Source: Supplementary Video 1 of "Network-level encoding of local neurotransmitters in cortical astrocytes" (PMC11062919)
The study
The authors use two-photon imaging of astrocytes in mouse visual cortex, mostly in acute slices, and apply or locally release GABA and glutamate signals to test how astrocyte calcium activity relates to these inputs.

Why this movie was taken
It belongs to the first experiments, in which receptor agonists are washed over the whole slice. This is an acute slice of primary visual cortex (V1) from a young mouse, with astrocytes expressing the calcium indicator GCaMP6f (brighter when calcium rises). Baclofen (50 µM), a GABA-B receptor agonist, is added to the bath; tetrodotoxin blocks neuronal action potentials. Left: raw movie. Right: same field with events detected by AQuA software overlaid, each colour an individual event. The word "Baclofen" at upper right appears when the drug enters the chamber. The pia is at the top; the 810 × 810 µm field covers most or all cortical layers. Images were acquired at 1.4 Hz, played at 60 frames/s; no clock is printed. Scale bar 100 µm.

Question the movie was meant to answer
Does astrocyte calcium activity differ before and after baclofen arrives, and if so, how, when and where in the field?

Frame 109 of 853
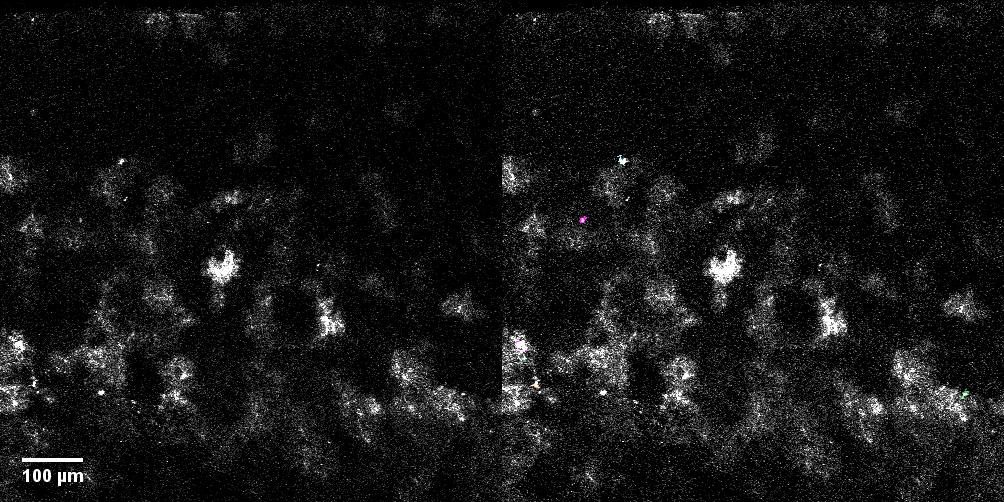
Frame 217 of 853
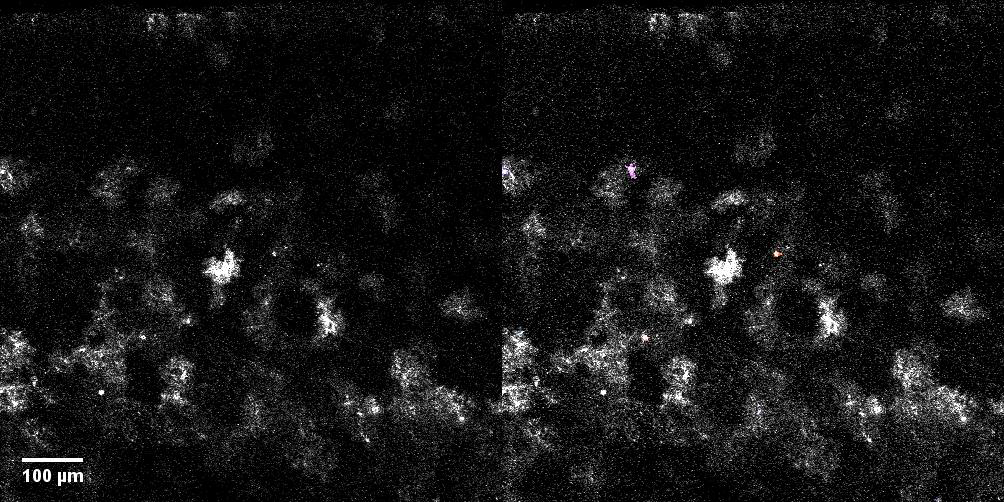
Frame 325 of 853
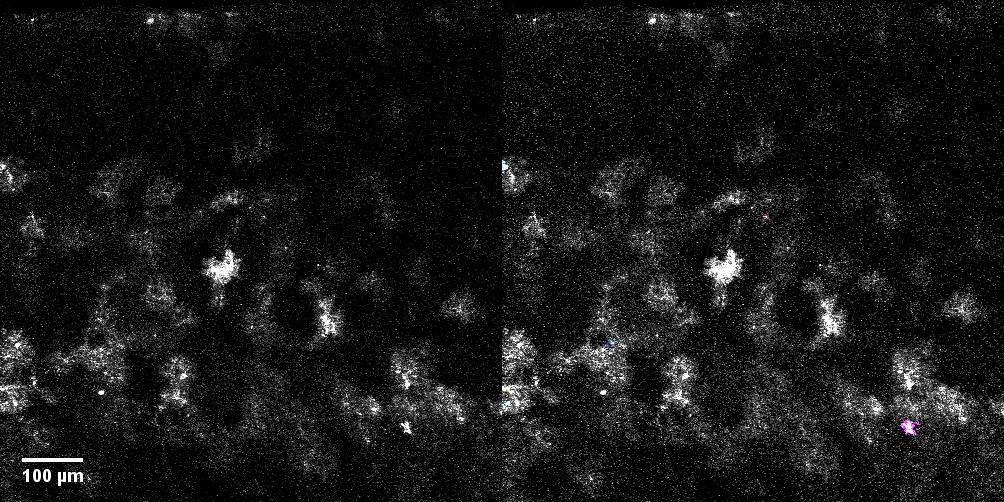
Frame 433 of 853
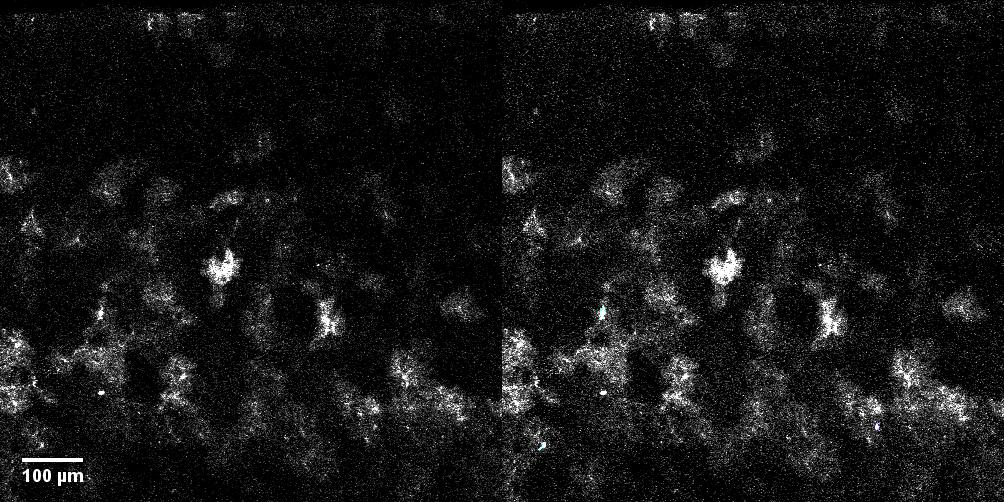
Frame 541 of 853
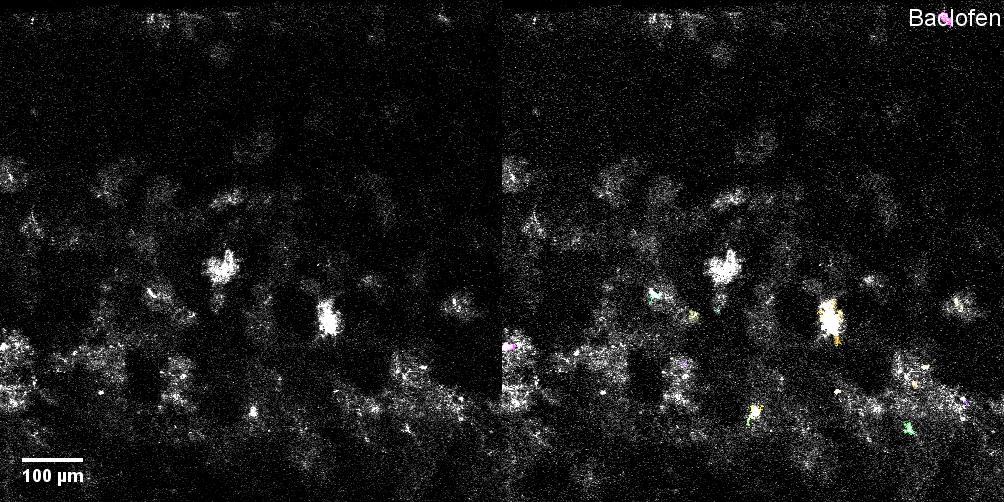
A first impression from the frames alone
A territory with repeated small spontaneous events later produces arbor-wide baclofen rises. Seen: marked spots at frames 109, 147, 195 and 414 lie within roughly 45 µm of the arbor that lights almost entirely at 391-413 s (frame 560), then again near 475 and 487 s (frames 657, 682-687). The strong mid-depth responder also had an edge event in the baseline. Inference: baclofen may turn existing release domains from confined to spreading, so baseline activity could predict which astrocytes respond widely. That would make the response depend on cell state (resting IP3, store load) as well as receptor density. Two cells is anecdotal.

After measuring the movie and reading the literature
Already-active astrocytes are somewhat likelier to respond widely
In one slice, 8 of 36 astrocyte territories that flickered before baclofen later lit up widely against 2 of 40 quiet ones, but this difference is not significant among the brighter cells, the example's most repetitive spot never relit, and the source paper already asked the same question with other stimuli.

First, what fails or cannot be run. Only one bath-drug slice is available, nothing here measures IP3 or stores, and there is no vehicle control. The brightness-restricted test came out against the claim.

An astrocyte about 390 µm below the pia shows small confined calcium spots before baclofen. About a minute after the drug label appears, much of its arbor lights, and it does so three times. The reader proposed that baclofen turns existing release sites from confined to spreading.

The wide rises are real in the raw panel: frames 551-577, 647-671 and 673-695, each 1,700-2,200 µm². At most about half the territory is lit at once. Of the four marked baseline frames, two (109, 147) are one focus that pulsed about five times, went silent, and lay outside all three wide rises. It may belong to a dim neighbour. The other two spots are inside the territory; the first rise begins near one of them, but the other joins late.

Across 76 territories, 8 of 36 baseline-active ones later lit widely against 2 of 40 silent ones (p=0.04). In the brighter half it is 8 of 25 against 2 of 13 (p=0.44). The correlation with extent is 0.36 after brightness, depth and area, survives shuffling among neighbours (p=0.003), but fades among bright or already-active territories. Wide rises start slightly nearer to foci than chance (17 vs 22 µm), yet 27 of 36 footprints contain a focus against 22.9 expected (p=0.15).

I favour lasting differences between territories in labelling or excitability. Baseline counts from the t-ACPD session predict the baclofen response equally well, and in the uncaging movies early baseline predicts late baseline about as well as the stimulus period. One control speaks against me: in this movie early baseline did not predict late baseline (0.05) but did weakly predict post-drug extent (0.27), a difference whose interval includes zero. A real predisposition therefore remains possible.

The source paper has largely asked this. It plots baseline against baclofen-evoked frequency per astrocyte (ED Fig. 1c), finds no propagation increase with baclofen, and for uncaging shows that event rate does not predict spreading responses while cells with many propagating baseline events respond less (Fig. 4m, ED Fig. 5). Another study shows local events becoming cell-wide above about 23% of the arbor (PMC11649242).

Seen: real spots, wide rises, a weak association in one slice. Untested: cause and mechanism. Conversion of foci by baclofen is not shown.

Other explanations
1) Baclofen turns confined foci into spreading ones. About 12%. For: onsets of 36 wide events (>1,000 µm²) lie slightly nearer to baseline foci than random points in their own footprints (median 17 vs 22 µm, one-sided p=0.02); 51% of 107 foci have a later onset within 8 µm vs 38% for brightness/depth-matched points. Against: 17 µm is a large fraction of a cell; footprints contain a focus in 27 of 36, vs 22.9 by matched chance (p=0.15); only 9 of 29 repeating foci fall in a wide footprint; the strongest nearby focus never relit; largest baseline event area does not predict extent (rho 0.01, n=36).
2) Baseline-active cells are genuinely more baclofen-responsive, without conversion of foci (drug-specific predisposition). About 18%. For: early baseline predicts post-drug but not late-baseline extent; survives local shuffle. Against: difference interval includes zero; t-ACPD extent is predicted too (0.33), so not baclofen-specific.
3) Pure labelling/detection artefact. About 10%. For: brightness correlations and loss of effect in bright cells. Against: residual after brightness control; this cell's rises reach z 20-30.
4) The 109/147 focus belongs to a dim neighbour: possible, since it rises in t-ACPD about 15 frames after the arbor centre. If so, half the marked baseline frames are not this cell's.
5) Drift or spliced frames: excluded.

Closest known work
Nearest: PMC11062919 (source, opened). Same idea, that baseline activity predicts spreading responses, tested in neighbours after uncaging rather than bath baclofen; rate uninformative, baseline propagation inversely related. Left as new: only the focus-by-focus comparison under bath baclofen, which here is weak and from one slice.
PMC11649242 (opened): localized domain events become cell-wide once about 23% of the arbor is active; IP3R2 needed. Covers confined-to-spreading behaviour in one astrocyte; sensory stimulation in vivo, baseline foci not the predictor.
PMC12257579 (opened): baclofen and GABA calcium responses in prefrontal astrocytes; about 56% respond to GABA, attributed to heterogeneity; no baseline predictor in the passages read.
PMC4632942 (abstract opening only): V1 astrocyte subcellular activity mostly spontaneous with spot-like patterns.
PMC4444818 (abstract opening only): activity-dependent plasticity of astroglial calcium responses.

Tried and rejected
Drift, spliced frames, overlay-only artefact: rejected. Foci as strict starting points: not upheld. Footprints containing foci above chance: no (p=0.15). Robustness over watershed territories, 20/25/31 px tiles and overlay/raw detectors: counts often hold with the raw detector; maximum extent mostly does not in the subsets. Raw detection is permissive (759 baseline events vs 156 overlay), so includes noise. No-drug split-half control: does NOT support a stable trait in this movie (0.03-0.05), does in video 5 (0.48). T-ACPD event areas not used because overlays merge. Not runnable: across-slice test (one bath-drug field available), IP3 or store measurement, cell identity of the 109/147 focus, vehicle wash-in control.

